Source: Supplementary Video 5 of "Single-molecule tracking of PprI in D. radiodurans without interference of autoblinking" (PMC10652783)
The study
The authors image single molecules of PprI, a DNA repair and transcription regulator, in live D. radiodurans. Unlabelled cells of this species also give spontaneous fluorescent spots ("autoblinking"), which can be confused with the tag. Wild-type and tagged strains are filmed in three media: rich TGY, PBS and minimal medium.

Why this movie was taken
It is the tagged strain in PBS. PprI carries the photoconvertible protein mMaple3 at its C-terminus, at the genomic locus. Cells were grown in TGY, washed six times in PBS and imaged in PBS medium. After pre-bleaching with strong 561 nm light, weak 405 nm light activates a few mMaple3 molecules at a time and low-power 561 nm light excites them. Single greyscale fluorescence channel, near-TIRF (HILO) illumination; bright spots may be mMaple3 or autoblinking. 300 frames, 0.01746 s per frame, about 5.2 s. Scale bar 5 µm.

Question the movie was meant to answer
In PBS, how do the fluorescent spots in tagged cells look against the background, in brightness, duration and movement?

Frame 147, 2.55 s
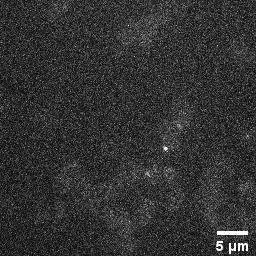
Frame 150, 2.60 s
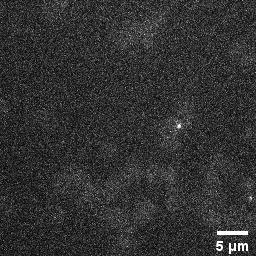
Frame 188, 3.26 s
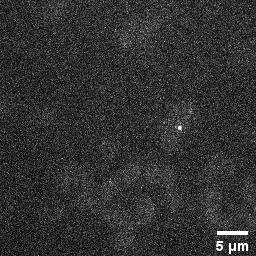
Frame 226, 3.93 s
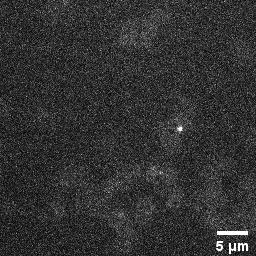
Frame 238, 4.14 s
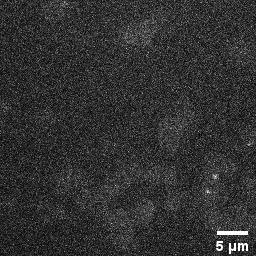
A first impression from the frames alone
Slow wandering at a rate better suited to a membrane or mobile complex than to a chromosomal site. Seen: the emitter wanders, ending roughly 0.7 µm from where it lit, while the cells do not drift and other held emitters stay within about 0.1 µm. The notes estimate roughly 0.07 µm²/s, and a final shift of about 0.5 µm comes just before loss. Established: chromosomal loci in bacteria usually move far more slowly, free proteins much faster, and many inner-membrane proteins at about this rate. Inference: if it is PprI, its partner may be a membrane or a mobile complex rather than packed DNA. A diffusing envelope autoblinker fits equally well. The late shift could be release just before darkening, or a second fluorophore.

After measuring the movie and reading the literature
Long-lived spot wanders slowly near cell rim
One bright spot in one group of cells tagged for the DNA-repair regulator PprI drifts slowly near the cell edge for 1.6 seconds, at the speed already reported for natural fluorescent blinkers sliding along this bacterium's cell wall, so it cannot be assigned to PprI or to a membrane partner.

What cannot be tested comes first: there is no membrane or DNA stain and no control fusion, so neither membrane location nor fluorophore identity can be decided here. The claim concerns one emitter in one movie.

The observation holds for it. Near (179,127) a spot lights at frame 146, dims, brightens at 183 and vanishes in one frame at 237. It shifts 0.61 µm before its last two steps and ends 0.97 µm away, while the whole field drifts by 13 nm or less. In the bright phase it diffuses at 0.059-0.062 µm²/s, where a static spot would give 0 ± 0.005. Three of three long-held emitters in the same movie have slopes near zero, although one gives 0.043 in a refit without outlier rejection. No few fixed sites reproduce the track. The last steps, 0.17 and 0.34 µm, exceed the earlier rate; motion is favoured over a second fluorophore, but a mid-frame swap is not excluded.

Position points to the envelope without proving it. The track lies 0.3 µm inside the rim ridge for most frames, reaches it at the end, and jumps along it. Its minor axis is unusually narrow over the whole track (P = 0.03), but the axis ratio (0.13) and both bright-phase tests (0.10) are unremarkable.

A fixed chromosomal site is therefore unlikely. The rest of the reader's interpretation is open. Unlabelled D. radiodurans already carries autoblinkers, about half of which slide along the wall at ~0.065 µm²/s, which matches. Brightness and life lean towards the tag: 91 frames, against about 19 and 54 in the paper's MM histograms, and 24 tracks of 20+ localisations in three tagged movies against none in three untagged ones. The lean is weak: 91 exceeds both histograms, movies differ in signal and scaling, some tracks may share an emitter, and both long tracks in untagged PBS also move near the rim.

Slow motion is seen in 9 of 24 long tagged tracks (1 of 5 PBS, 1 of 3 TGY, 7 of 16 MM), but their rim position was not reliably measured.

The paper's classes are immobile 0.07, slow 0.20 and fast 0.72, cut at 0.11. This track is 0.065 in its bright phase but 0.128-0.149 overall, so its class is ambiguous. Figs 1, 2, 5 and the supplementary figure images were not opened.

Overall: a real slow wanderer, possibly at the envelope, a new case of a known kind, with no demonstrated PprI partner.

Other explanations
(1) Mobile envelope autoblinker, about 0.4. For: published rate nearly identical, and about half of autoblinkers move along the wall; untagged PBS has rim-moving tracks (2 of 2). Against: brightness and a 91-frame life not matched in three untagged movies.
(2) PprI-mMaple3, or freed or aggregated tag, in a slow complex off the envelope or loosely on DNA, about 0.3. For: 0.3 µm inside the ridge for most frames; the paper's slow class is D* 0.20. Against: last frames at the rim; HU in this species averages 0.32 µm²/s.
(3) PprI fixed on a chromosomal site, <0.05. E. coli target-bound proteins are essentially immobile; the three held emitters have slopes near zero, this one 0.06.
(4) Localisation error, field drift or two fixed sites, <0.05: offset, registration and clustering tests. Local cell rocking was not tested.
(5) Late shift as a second fluorophore, about 0.3: unchanged brightness and the one-spot fit favour motion, but the centre on the joining line fits a mid-frame swap; one frame cannot settle it.
These overlap (species and place are separate questions), so they do not sum to one.

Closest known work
Nearest: PMC6145920 (opened). Untagged D. radiodurans autoblinkers: about half move along the cell wall at ~0.065 µm²/s, confinement radius ~250 nm; half nearly immobile. Same organism, rate and extent. Left as new: only that a brighter, 91-frame emitter in a PprI-mMaple3 strain moves likewise.
PMC10652783 (source, opened): immobile, slow and fast PprI classes.
PMC6707255 (opened): HU-PAmCherry, 0.32 µm²/s, confined to ~400 nm, this species.
PMC8022225 (opened): E. coli DNA-bound proteins essentially immobile, D* 0.11 with 35 nm error.
PMC4276291 (opened): E. coli model membrane protein 0.4 µm²/s, cited cytochrome bd domains about 0.05, so the rate fits large assemblies better than a single helix.
PMC10904395 (opened for keywords): no match for membrane or localisation. PMC12594526, PMC6120080 (passages): no usable rate.

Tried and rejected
Field drift; localisation error (12 nm offset, bright phase); fixed sites, K = 2-8. Two-site swap at frame 235: disfavoured, not excluded; spot elongation there was no guide, as neighbouring frames are equally elongated. PCA ratio as proof of a membrane (P = 0.13). Ridge percentiles across movies: not relied on, because long emitters contaminate the image they are scored against. Four-step D* as a discriminator: it fails, since held emitters give medians of 0.059, 0.102 and 0.256 and this one 0.076. My earlier claim that the paper would bin this molecule as immobile is withdrawn, because the whole-track D* is above its cut. Brightness across movies: not compared. Searches for PprI at the membrane and for slow membrane-associated regulators in Deinococcus found no such report.

